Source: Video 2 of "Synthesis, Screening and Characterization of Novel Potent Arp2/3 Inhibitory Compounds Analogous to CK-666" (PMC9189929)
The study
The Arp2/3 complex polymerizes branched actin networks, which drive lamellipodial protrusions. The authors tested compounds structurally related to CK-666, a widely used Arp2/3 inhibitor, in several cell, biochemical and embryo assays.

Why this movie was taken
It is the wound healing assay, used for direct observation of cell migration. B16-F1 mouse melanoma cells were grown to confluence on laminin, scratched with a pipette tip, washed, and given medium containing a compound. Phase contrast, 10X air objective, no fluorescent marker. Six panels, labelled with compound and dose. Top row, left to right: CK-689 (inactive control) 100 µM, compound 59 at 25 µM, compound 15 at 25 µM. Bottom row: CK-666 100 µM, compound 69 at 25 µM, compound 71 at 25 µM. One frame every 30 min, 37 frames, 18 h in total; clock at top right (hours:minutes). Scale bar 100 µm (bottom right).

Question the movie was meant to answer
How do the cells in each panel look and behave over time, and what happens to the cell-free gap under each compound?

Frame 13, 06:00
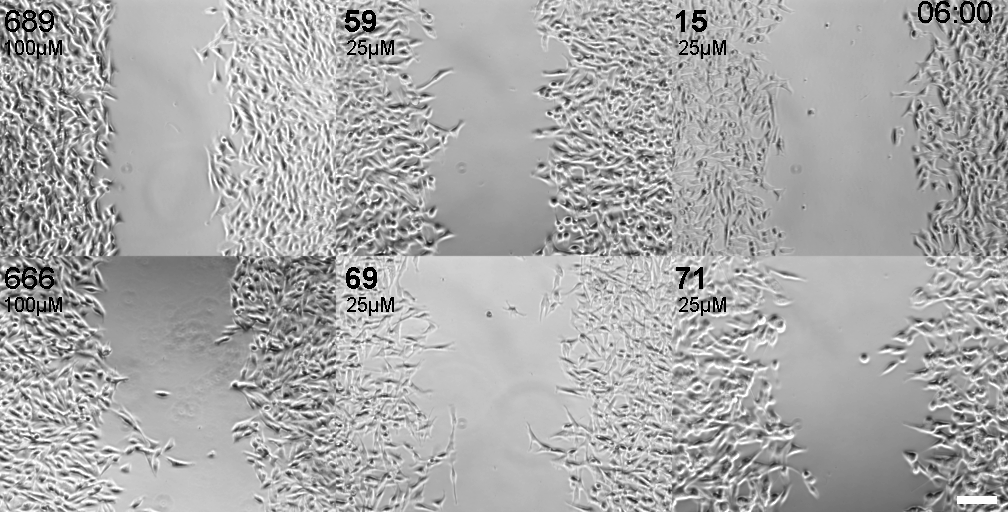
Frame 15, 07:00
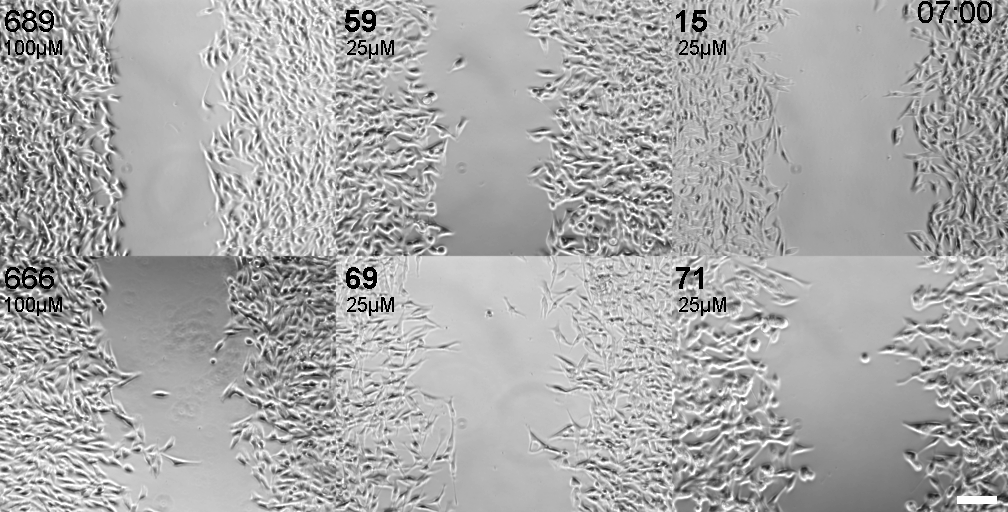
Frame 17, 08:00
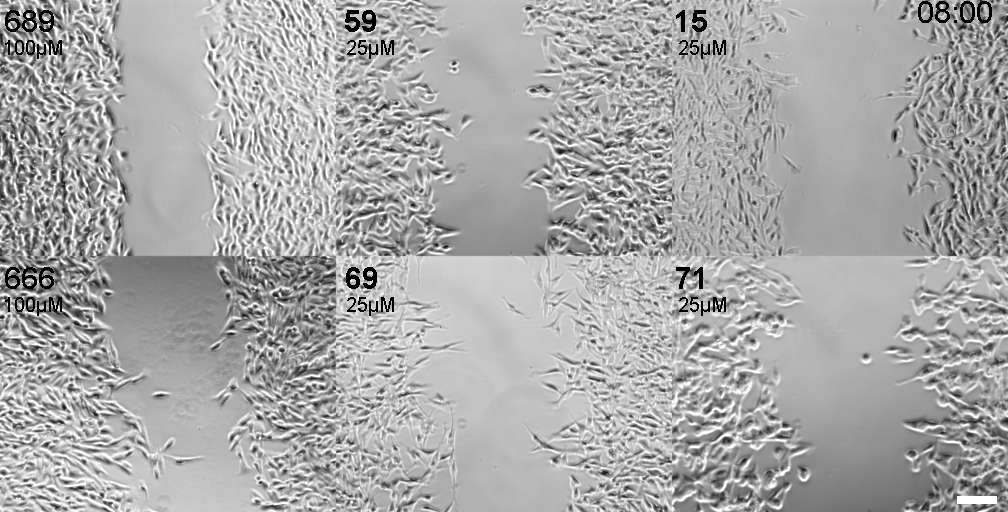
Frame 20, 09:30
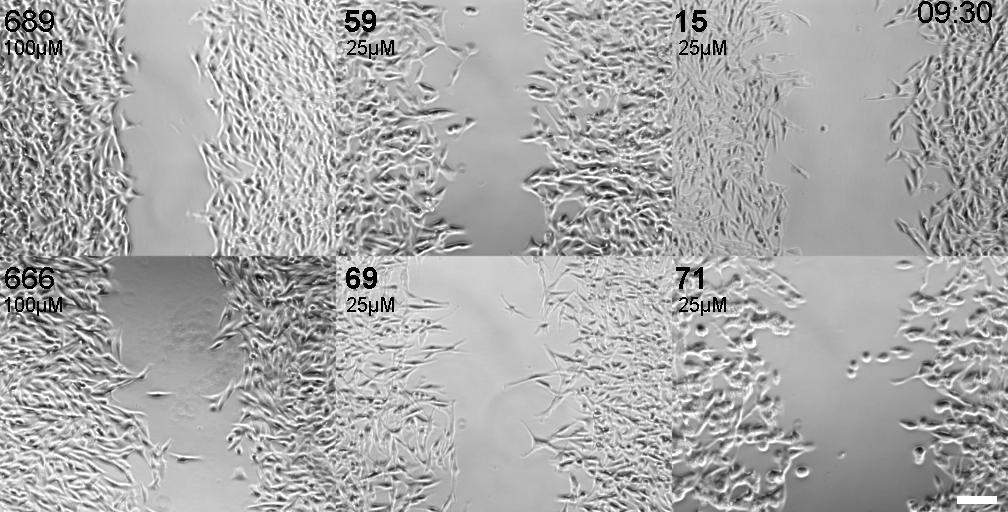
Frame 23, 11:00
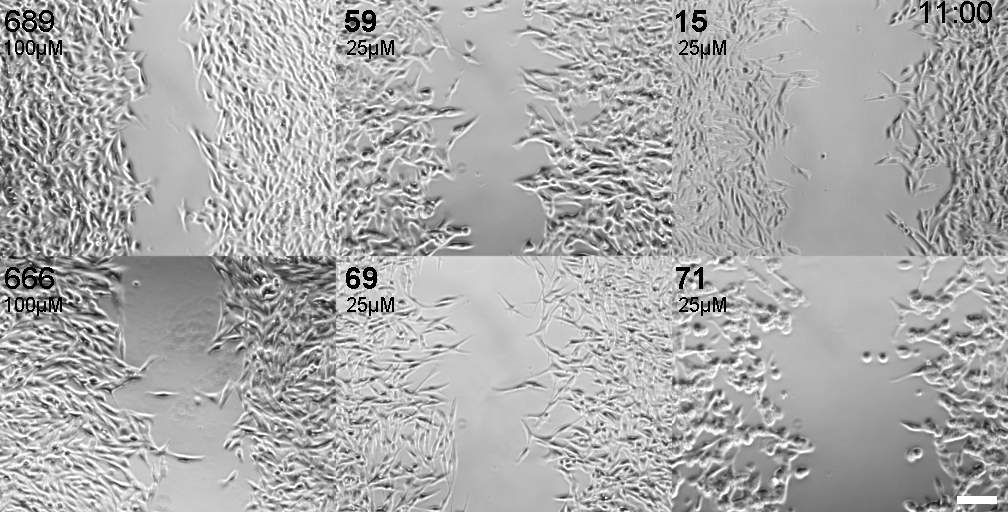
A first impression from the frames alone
Compound 59 has two phases: fast early closure, then arrest as the sheet opens. Seen: the compound 59 gap narrows at least as fast as the control up to about 08:00. From about 09:30 it slows, bare patches open behind the margins, and the long leader stops short of the opposite cells. Inference: this looks like a delayed effect (slow toxicity, adhesion loss, accumulation or a metabolite) rather than immediate block of protrusion. An endpoint assay alone would misread it as slow migration throughout.

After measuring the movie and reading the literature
Compound 59 slows wound closure late, not early
With 25 µM of compound 59, melanoma cells first fill a scratch about as fast as control cells, then slow from about 4-6 h and partly stop after 12 h, a time course the source paper already plots with statistics but does not discuss.

Nothing here tests a cause: late viability, adhesion imaging and washout are absent, and there is one movie field of 59 at 25 µM. Three measurements also went against a strong reading: the arrest is incomplete, within-sheet motion does not separate 59 from CK-666, and 59 at 100 µM lacks a clear control-like early phase.

What stands is the shape of closure. The 59 gap closes at 39 µm/h in the first 4 h, then 20, 13.5 and 5; the inactive control CK-689 stays between 22 and 25 until 12 h. Cut into bands, 12 of 12 margin segments under 59 are slower after 12 h than before 8 h, against 8 of 12 under CK-666. Slowing starts at 4-6 h rather than 09:30 and looks progressive. After 12 h, 6 of 12 bands have stopped or retreated, while 5 still advance at 8-16 µm/h. Part of the early burst is rounded cells flattening after the scratch; CK-689 in Video 1 shows a similar early break, but goes on to close.

The sheet does open, slightly: 5.4% bare behind the moving margin, but 2.5% of the original sheet, against 19% with compound 71. I had read a rise in image correlation from 0.16 to 0.82 as a sheet-wide freeze. Tile tracking, which recovers imposed shifts in 45 of 45 tiles, shows motion falling in every panel of this movie and ending similar in 59 and CK-666 (3.75 and 5.0 µm/h, about one pixel). I withdraw that claim.

At 100 µM, 59 halts more fully (12 of 12 bands at 2 µm/h or less), with rounding and 25% bare sheet. But its left margin is slow from the outset, so some effect is immediate at that dose. Viability at 4 h is normal; later it is unknown. An effect that builds up over hours is my best account at about 0.5; re-spreading, cumulative Arp2/3 inhibition and lost division remain open.

The finding is not new. Fig. 2E plots it in nine fields: 59 follows the control to 6 h and is flat from 12 to 18 h. Table S3 gives p = 0.80 against control at 6 h and p < 0.0001 against both references at 18 h. The text says only that 59 'appeared more active than CK-666', which fits 18 h but not 6 h. That scratch assays mix migration, death and growth is established (PMC6976598). What remains is finer timing and a caution about judging Arp2/3 potency from the endpoint.

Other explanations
1. Fast early phase is re-spreading after the scratch, over a constant modest inhibition (about 0.2). For: cells are round at frame 1; CK-689 in Video 1 also goes from -36 to -15 µm/h at 2.5 h, and a two-line fit leaves only 14% of its one-line residual, so a break alone is not specific to 59. Against: CK-689 then keeps closing to completion in 2 of 2 movies; 59 keeps falling, 20, 13.5, 5.

2. Cumulative on-target Arp2/3 inhibition (about 0.15). For: 59 reduces lamellipodia; CK-666 slows too (two-line break at 6.5 h in Video 2, 2.0 h in Video 1), and its sheet becomes equally still by displacement. Against: CK-666 at 100 µM keeps closing in 2 of 2 movies, and on average in Fig. 2E.

3. Lost proliferation (about 0.1). For: all are EdU hits in MCF10A cells; patches appear in the newly covered strip. Against: 15, 69 and CK-666 are hits too and keep closing at these doses. Divisions were not counted.

4. General culture ageing or crowding: motion falls in every panel of this movie, CK-689 included. It contributes, but does not explain the closure difference.

5. Imaging artefact (drift, splice, threshold): below 0.05.

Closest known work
Nearest: PMC9189929 (source, opened): plots the same two-phase curve with p-values. Left as new: only the half-hour time resolution, an estimated break near 6 h in one field, the band counts and the small late patches; no new mechanism.
PMC6976598 (opened in passages): separates migration from cell death in wound closure by time-lapse and a caspase dye. Same general caution; different drugs and cells.
PMC6327619 (opened in passages): cytotoxic alkaloids in scratch assays imaged every 24 h; same confounding, no hour-scale onset in the parts read.
PMC11316031 (opened in passages): CK-666 and CK-869 differ by Arp2/3 iso-complex; cites the analogs, no time course for 59 in the parts read.
Seven searches (16, 17, 18, 23, 24, 25, 27) gave no other paper on compound 59.

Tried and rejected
Sheet-wide freeze special to 59: suggested by image correlation, rejected after tile tracking, since CK-666 is nearly as still and all panels slow. A first tile-tracking run gave no output. Complete arrest in this field: rejected, 5 of 12 margin bands still move. A sheet that opens widely: rejected, 2.5% of the original sheet. Break-point fit as proof by itself: rejected, CK-689 in Video 1 also breaks. Largest-empty-region gap breaks up when cells bridge it, so row-wise width was used. Mitotic arrest and division counts were not tested.

